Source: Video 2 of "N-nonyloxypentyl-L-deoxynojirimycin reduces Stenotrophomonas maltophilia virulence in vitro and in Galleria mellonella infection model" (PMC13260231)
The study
The authors test whether L-NPDNJ changes growth, virulence-related properties and host interactions of S. maltophilia, using bacterial assays, cultured human and mouse cells, and moth larvae.

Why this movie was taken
It belongs to a set of three comparing confluent layers of A549 human lung epithelial cells in serum-free DMEM, given filtered cell-free supernatant (diluted 1:8) from untreated K279a bacteria, supernatant from K279a grown with L-NPDNJ (128 µg/mL), or no supernatant. By its number this file is the L-NPDNJ-treated supernatant, but no treatment is printed in the frames, so the condition is not certain. Single panel, phase contrast, 10x objective, no fluorescent marker; no bacteria are added. Stated timing is one image every 10 min for 2.5 h at 37 °C, which does not match the file's 31 frames, so the true interval is uncertain. No clock is printed. Scale bar 50 µm.

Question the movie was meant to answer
What happens, if anything, to the shape of the cells and the continuity of the layer over time under this condition?

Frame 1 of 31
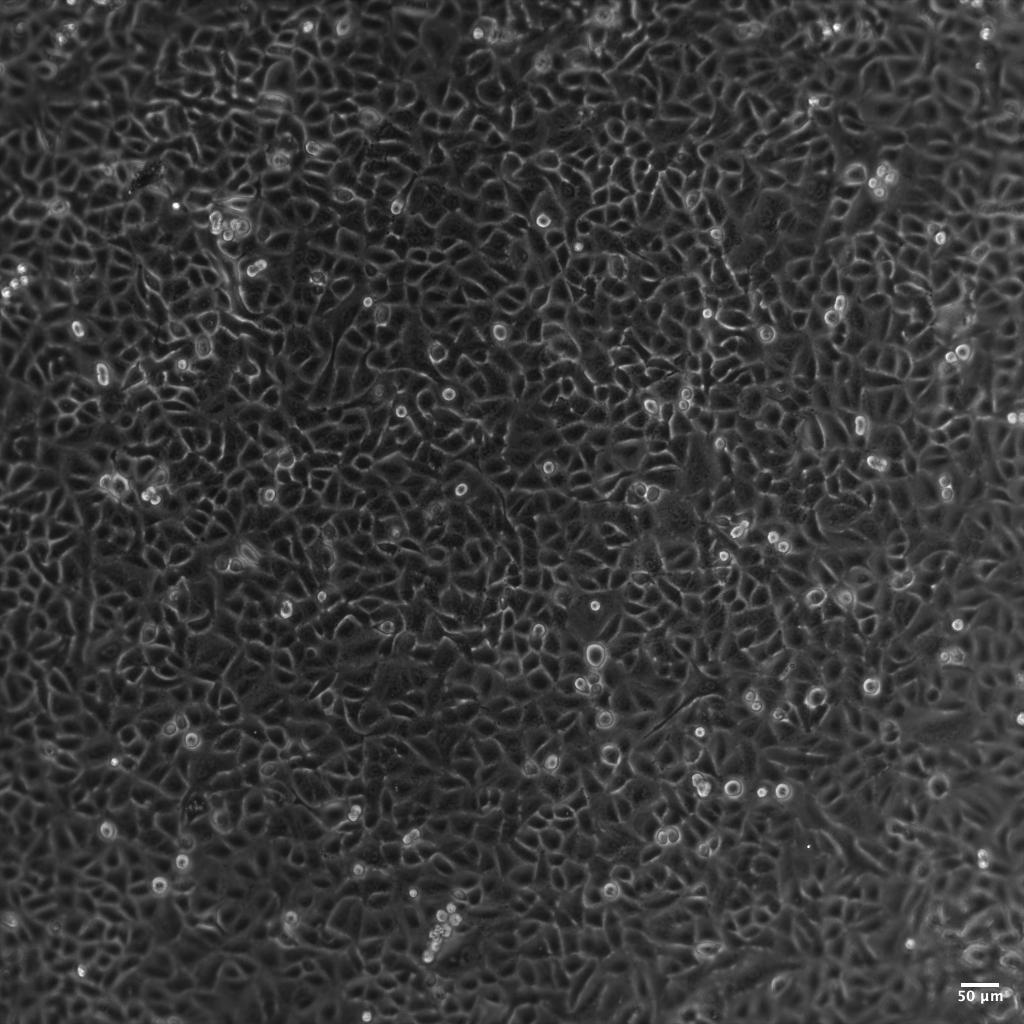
A549 cells, a human lung adenocarcinoma line with features of alveolar type II cells, form an intact, confluent sheet here. Each cell normally holds its flat, polygonal shape by balancing actomyosin tension against integrin adhesion to the matrix beneath and cadherin-based adhesion to its neighbours. If those anchors are cut, the same tension pulls the cell into a ball and opens the sheet. The experiment probes this using only what the bacteria have secreted. In other work, S. maltophilia K279a exports serine proteases, notably StmPr1 and StmPr2, through its Xps type II system, and these round and detach A549 cells. Serum-free medium removes serum protease inhibitors that could mask such activity. If this is the L-NPDNJ supernatant, the test is whether treated bacteria release less of it, though the frame does not confirm the condition.

At the start, the cells meet edge to edge along thin phase-bright borders, with no clear cell-free gaps. Large, well-spread cells sit among small, tightly packed ones, as is common in A549 cultures. Scattered round, refractile cells, some in pairs or clusters, are probably a mix of dividing cells and dying or loosely attached ones. They are the baseline against which any new rounding must be judged.

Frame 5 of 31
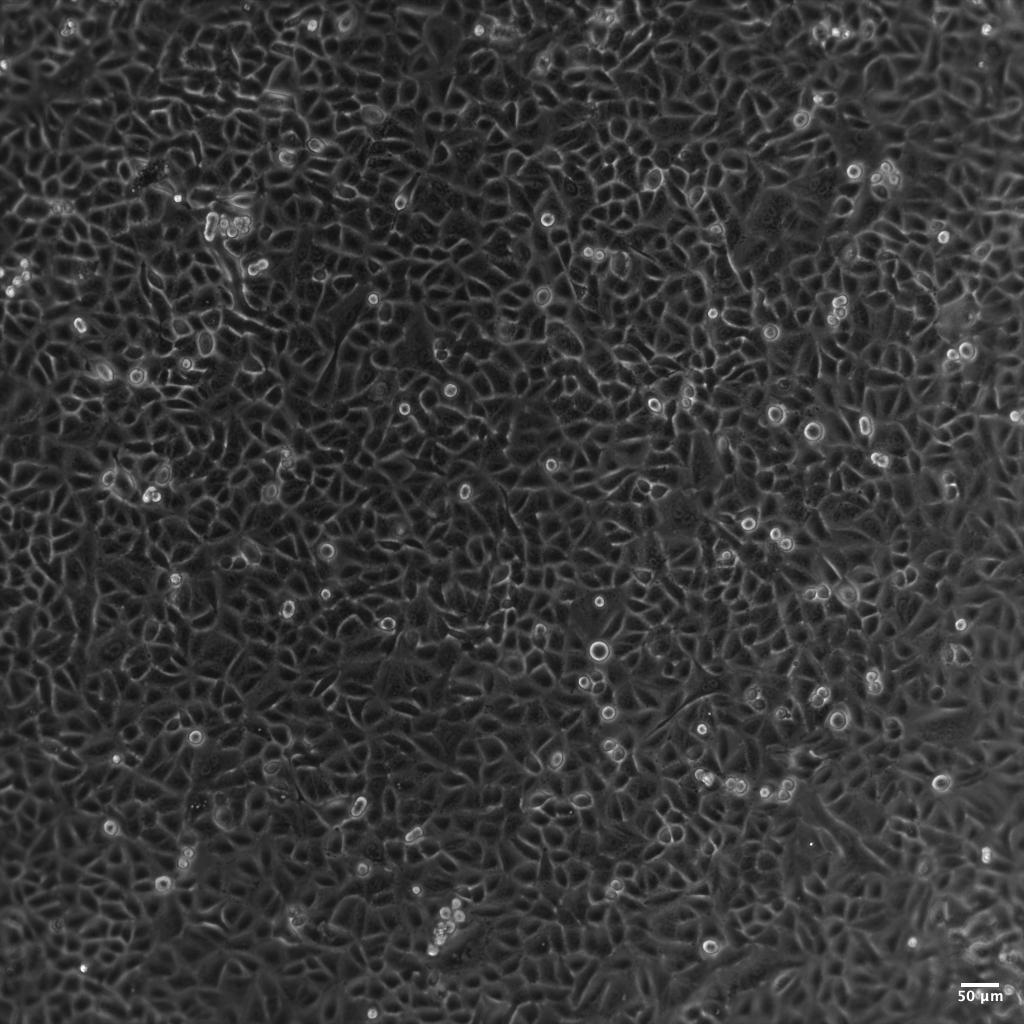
The A549 sheet is still holding, and most of the shape change so far is the cells' own division cycle. Several cells that began round have each become a pair of touching daughters, including neighbours in the lower right half of the sheet, while other flat cells nearby have newly rounded into large, smooth spheres. A cell entering mitosis loosens its focal adhesions and stiffens its actomyosin cortex, which makes it bulge up and refract light; cytokinesis then splits it, and the daughters respread. This supports the earlier guess that many of the baseline round cells were dividing. Small bright spheres that barely change are more likely dead or loosely attached cells.

Proteolytic detachment should instead round cells without splitting them, often in neighbouring groups, and open gaps. Neither is evident: borders remain continuous around the rounded cells. Any matrix-cutting activity is therefore absent, too weak, or not yet far enough along to show, and these alternatives cannot be separated here.

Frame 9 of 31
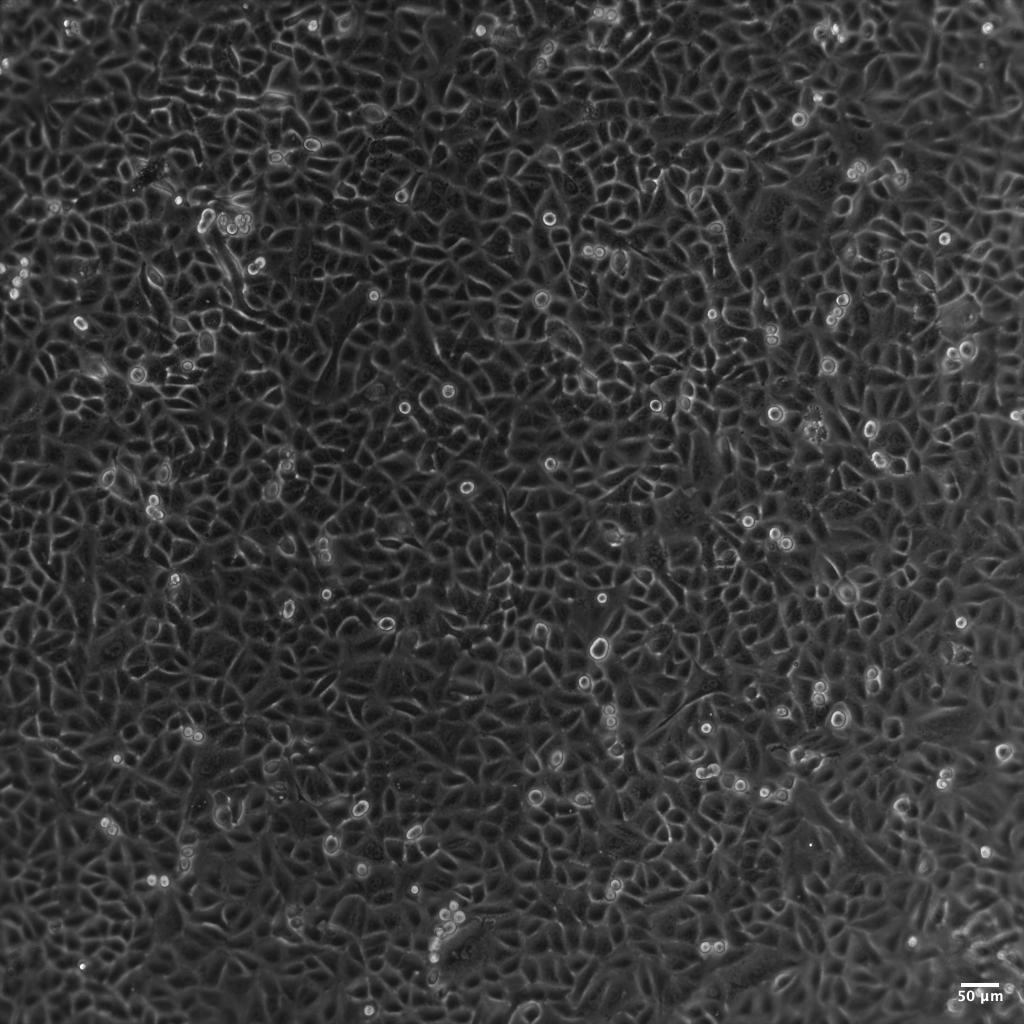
Mitosis still accounts for most shape change in the A549 sheet. Several cells that were single spheres have become touching pairs, including one near the lower edge and one near the right edge, and the pair beside a large, spread cell in the right half has flattened back into the layer. Those daughters have evidently rebuilt enough adhesion to spread, which argues against strong loss of attachment at this stage. Other flat cells have newly rounded, singly and well apart, as expected of unsynchronised division. The largest sphere, right of centre, is now elongating, possibly entering anaphase.

One large round cell in the right half behaves differently: within about one frame its smooth outline broke into a rough, lobed mass that persists without forming two clear daughters. It is probably blebbing during death or an abnormal mitotic exit; phase contrast cannot say which. Its neighbours remain flat and joined, so this isolated event is weak evidence for any toxic effect of the supernatant.

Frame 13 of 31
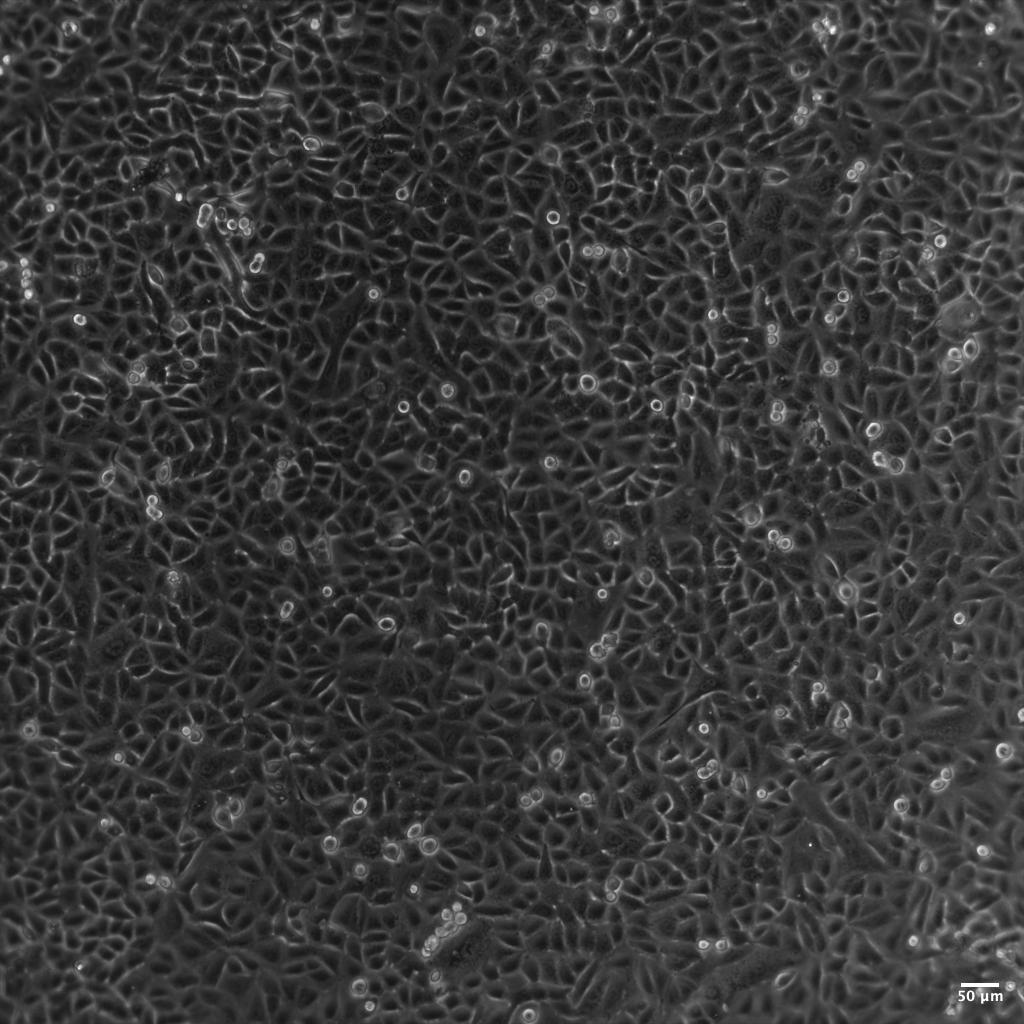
The A549 sheet keeps dividing without coming apart. The largest sphere, suspected earlier of entering anaphase, narrowed at its middle and pinched into two touching bodies within about two frames, which supports that reading. The two are unequal and rough-edged, however, and one is granular, so this cell is probably blebbing hard as it divides and may not finish cleanly; it had already been round since the first frame, far longer than its neighbours stay round. A round cell below it split into two smooth daughters, as did the cell beside the lobed one. A rounded pair in the lower right half has flattened back into the layer, so these cells can still build the adhesions needed to spread.

Newly rounded cells mostly appear singly, including a large sphere near the middle. Two others, however, rounded close together beside an already bright cell in the lower left half. Grouped rounding could mark local loss of attachment, but chance mitotic entry is at least as likely, because the surrounding borders remain closed; whether these cells divide will help decide.

The lobed cell has lost much of its refractility and now looks granular and low. That probably reflects collapse after death, although respreading remains possible. Its neighbours still hold together.

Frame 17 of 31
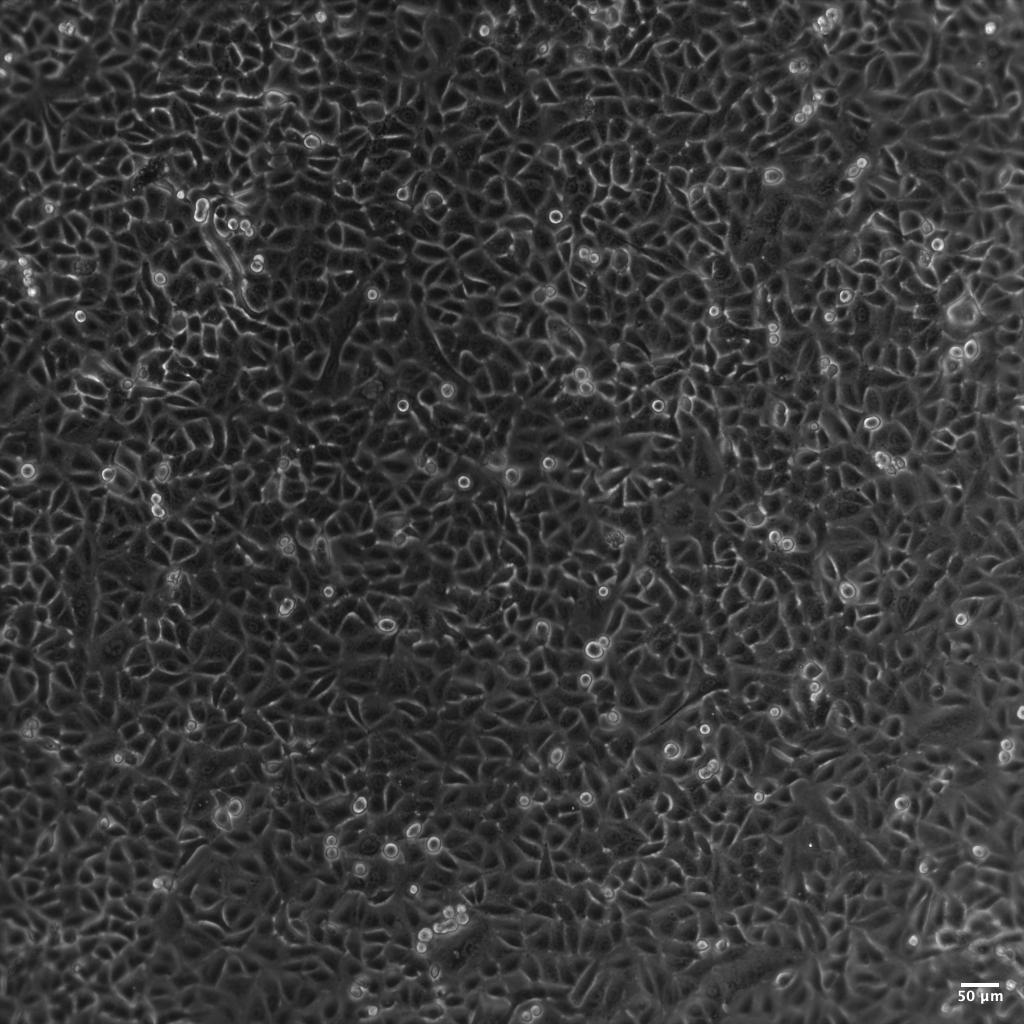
Division and respreading still dominate, and the A549 sheet stays closed, but its cells are starting to pull in slightly: cell edges are becoming brighter and thicker in most parts of the sheet, most clearly toward the left edge. The area of strongly refracting edge is about a quarter above its early level, more than new mitotic spheres obviously explain, so cells are probably becoming taller at their margins as tension gains on adhesion.

The large sphere near the middle split into two touching daughters within about two frames, and single spheres at the right edge and in the lower left half also became pairs. That last division, within the group of round cells flagged earlier, favours mitosis over local detachment there, although two nearby spheres remain undivided. In the right half, rounded pairs have flattened and lost their bright rims, so adhesion still supports spreading.

The largest sphere's division appears to have failed. Its two rough bodies drew back together as a lobed mass, which then smoothed into one large sphere with a small bright body attached, probably a regressed cleavage or a dying cell that shed a fragment. The earlier lobed cell has sunk into the layer, leaving a small bright body, which fits death and fragmentation but could mean respreading around debris. One member of a bright pair below it has now turned lobed, probably blebbing. These irregular cells are scattered and open no gaps.

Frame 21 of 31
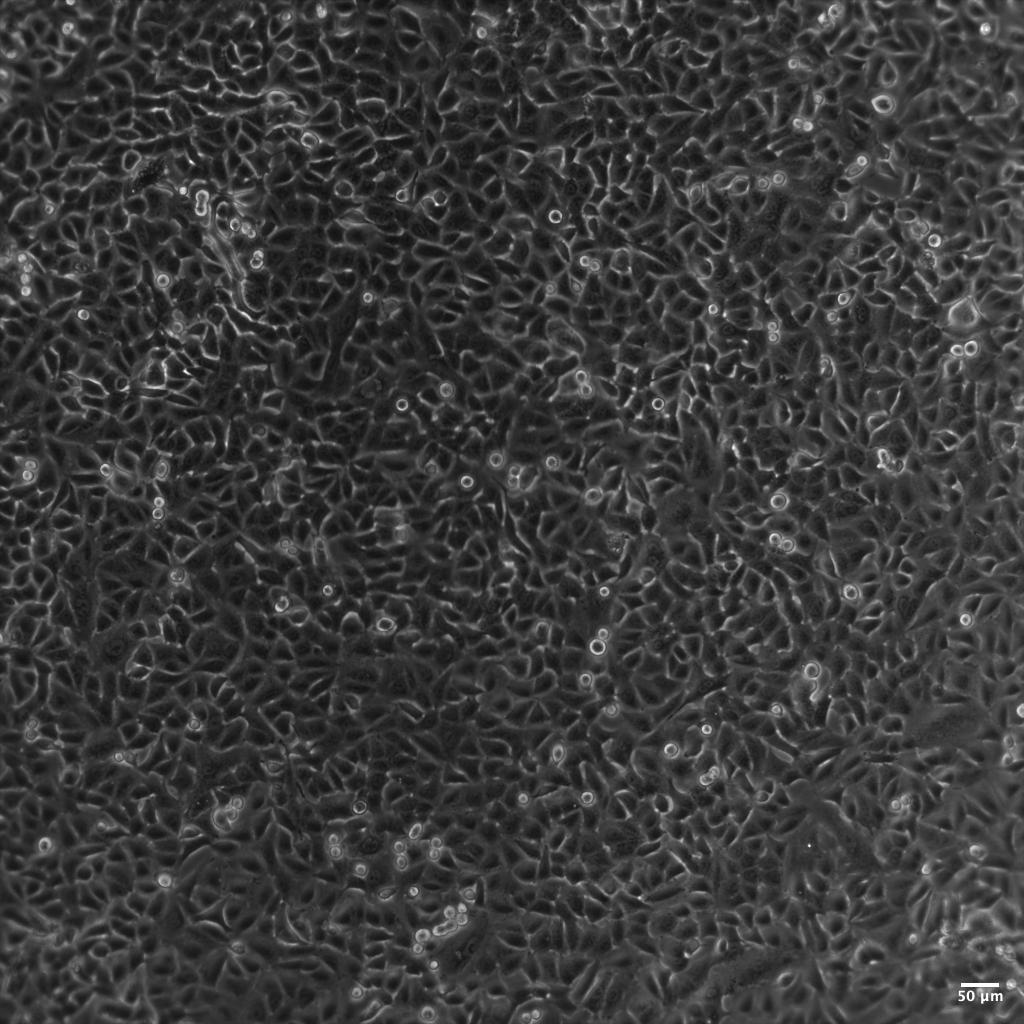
The A549 sheet is contracting across the whole field, and its first probable gap has opened while mitosis continues. Cells have narrowed and their edges have thickened and brightened nearly everywhere; the strongly refracting edge area is now about one and a half times its early level. Cells that pull in and stand taller at their margins look like this, so tension is probably beginning to win over weakening adhesion before most neighbours separate. Near the upper right, the cells beside the remaining pair from an early round-cell cluster have drawn apart around a smooth, featureless patch, which appeared over about two frames and is still growing. A very flat cell could look similar, so its persistence will matter.

The two undivided spheres in the lower left half, flagged earlier as possible local detachment, have both become touching daughter pairs, so that cluster is best explained by neighbouring divisions. The sphere to the left of the new patch also elongated, split within about two frames and began to separate, and single cells near the left edge, the centre and the lower right half became pairs. The spindles and cytokinetic rings evidently still work in most cells under this medium.

New spheres rise singly, including one right of centre that took one or two frames to round up. One bright oval cell in the right half instead flattened without visible division, probably a transient rounding or an aborted mitosis. The lobed cell below it has become a more compact, ragged mass, which favours death over recovery.

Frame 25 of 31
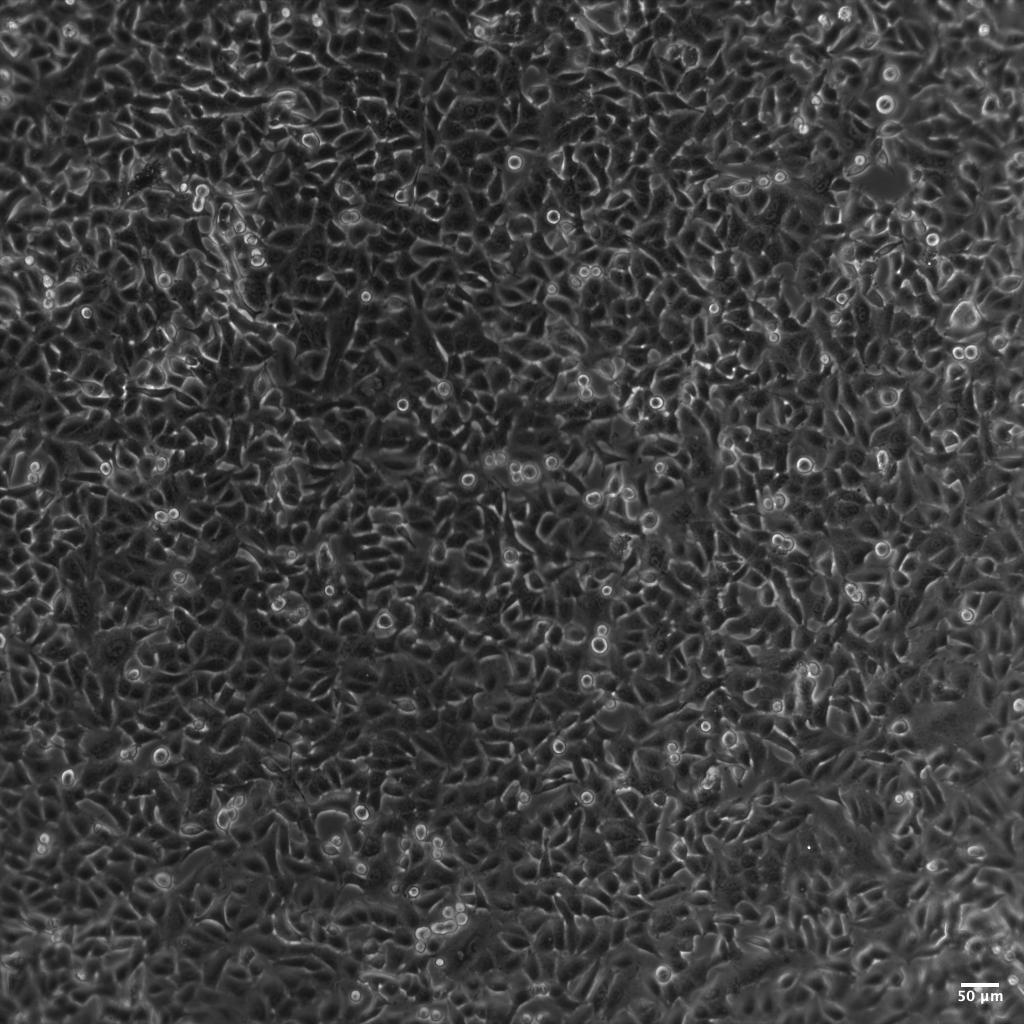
The A549 sheet is losing local continuity as its cells keep contracting, although division continues. The smooth patch near the upper right has persisted and its clear area has grown nearly threefold since the last view, with the cells around it squeezed into narrow, bright shapes. Steady enlargement favours a true gap over a flat cell. A smaller, smooth patch with a curved bright border is now visible in the lower left half, and cell edges elsewhere are thicker and more broken than before, so the gaps are the first failures in a sheet that is tightening everywhere.

Neighbouring cells are probably pulling apart as actomyosin tension outweighs weakened adhesion, perhaps through proteolysis of matrix or junction proteins; in other work, S. maltophilia proteases degrade collagen and fibronectin, and StmPr1 also cuts E-cadherin (PMC7053507). Serum-free medium alone is a poor explanation: in the companion movie without supernatant, the layer shows no comparable tightening or gaps at the same frame.

Most full rounding still looks mitotic: several single spheres, including two in the right half and one near the left edge, have become touching pairs, while new spheres rise mostly singly. There is no sheet-wide detachment.

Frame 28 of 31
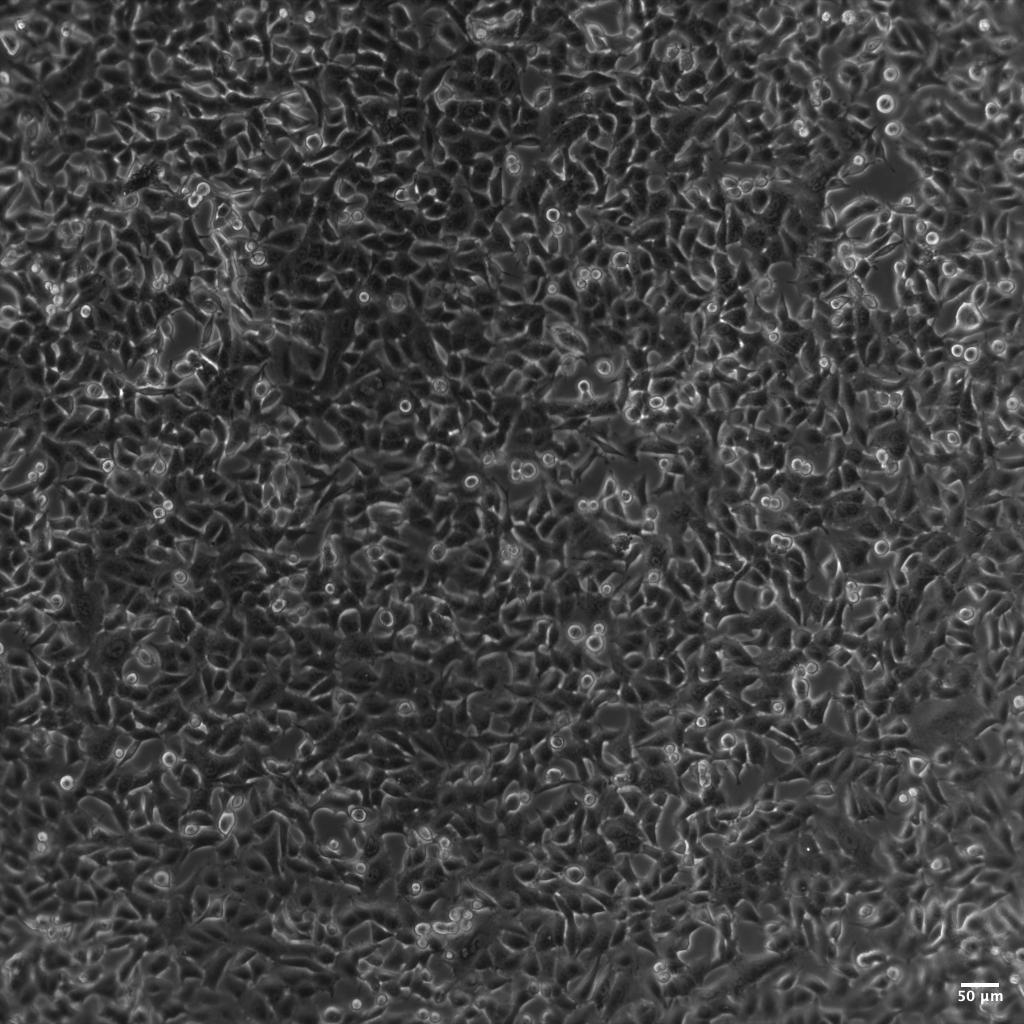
The A549 sheet is now separating at many sites. The upper-right opening has widened further and become angular, with cells drawn into points at its rim, so it is a true gap, and a second gap has opened below it. In the upper left half, a featureless space appeared within one frame and then grew, while others opened near the centre and along the lower part of the sheet.

Cells at the rims mostly stay linked to neighbours and narrow or curve rather than round up singly. Matrix anchorage is probably failing at least as fast as cell-cell junctions, letting actomyosin tension pull joined groups apart. Cell edges had been thickening across the sheet well before these openings spread, so adhesion probably weakened gradually, as slow proteolysis could produce, until many margins gave way within a few frames. Local crowding may decide where gaps form, but serum-free medium alone is unlikely to cause them, because cells kept in it without supernatant stay closed at this frame.

Division continues: two single spheres, one above the centre and one in the right half, became pairs, so the cells losing their hold are not generally dying.

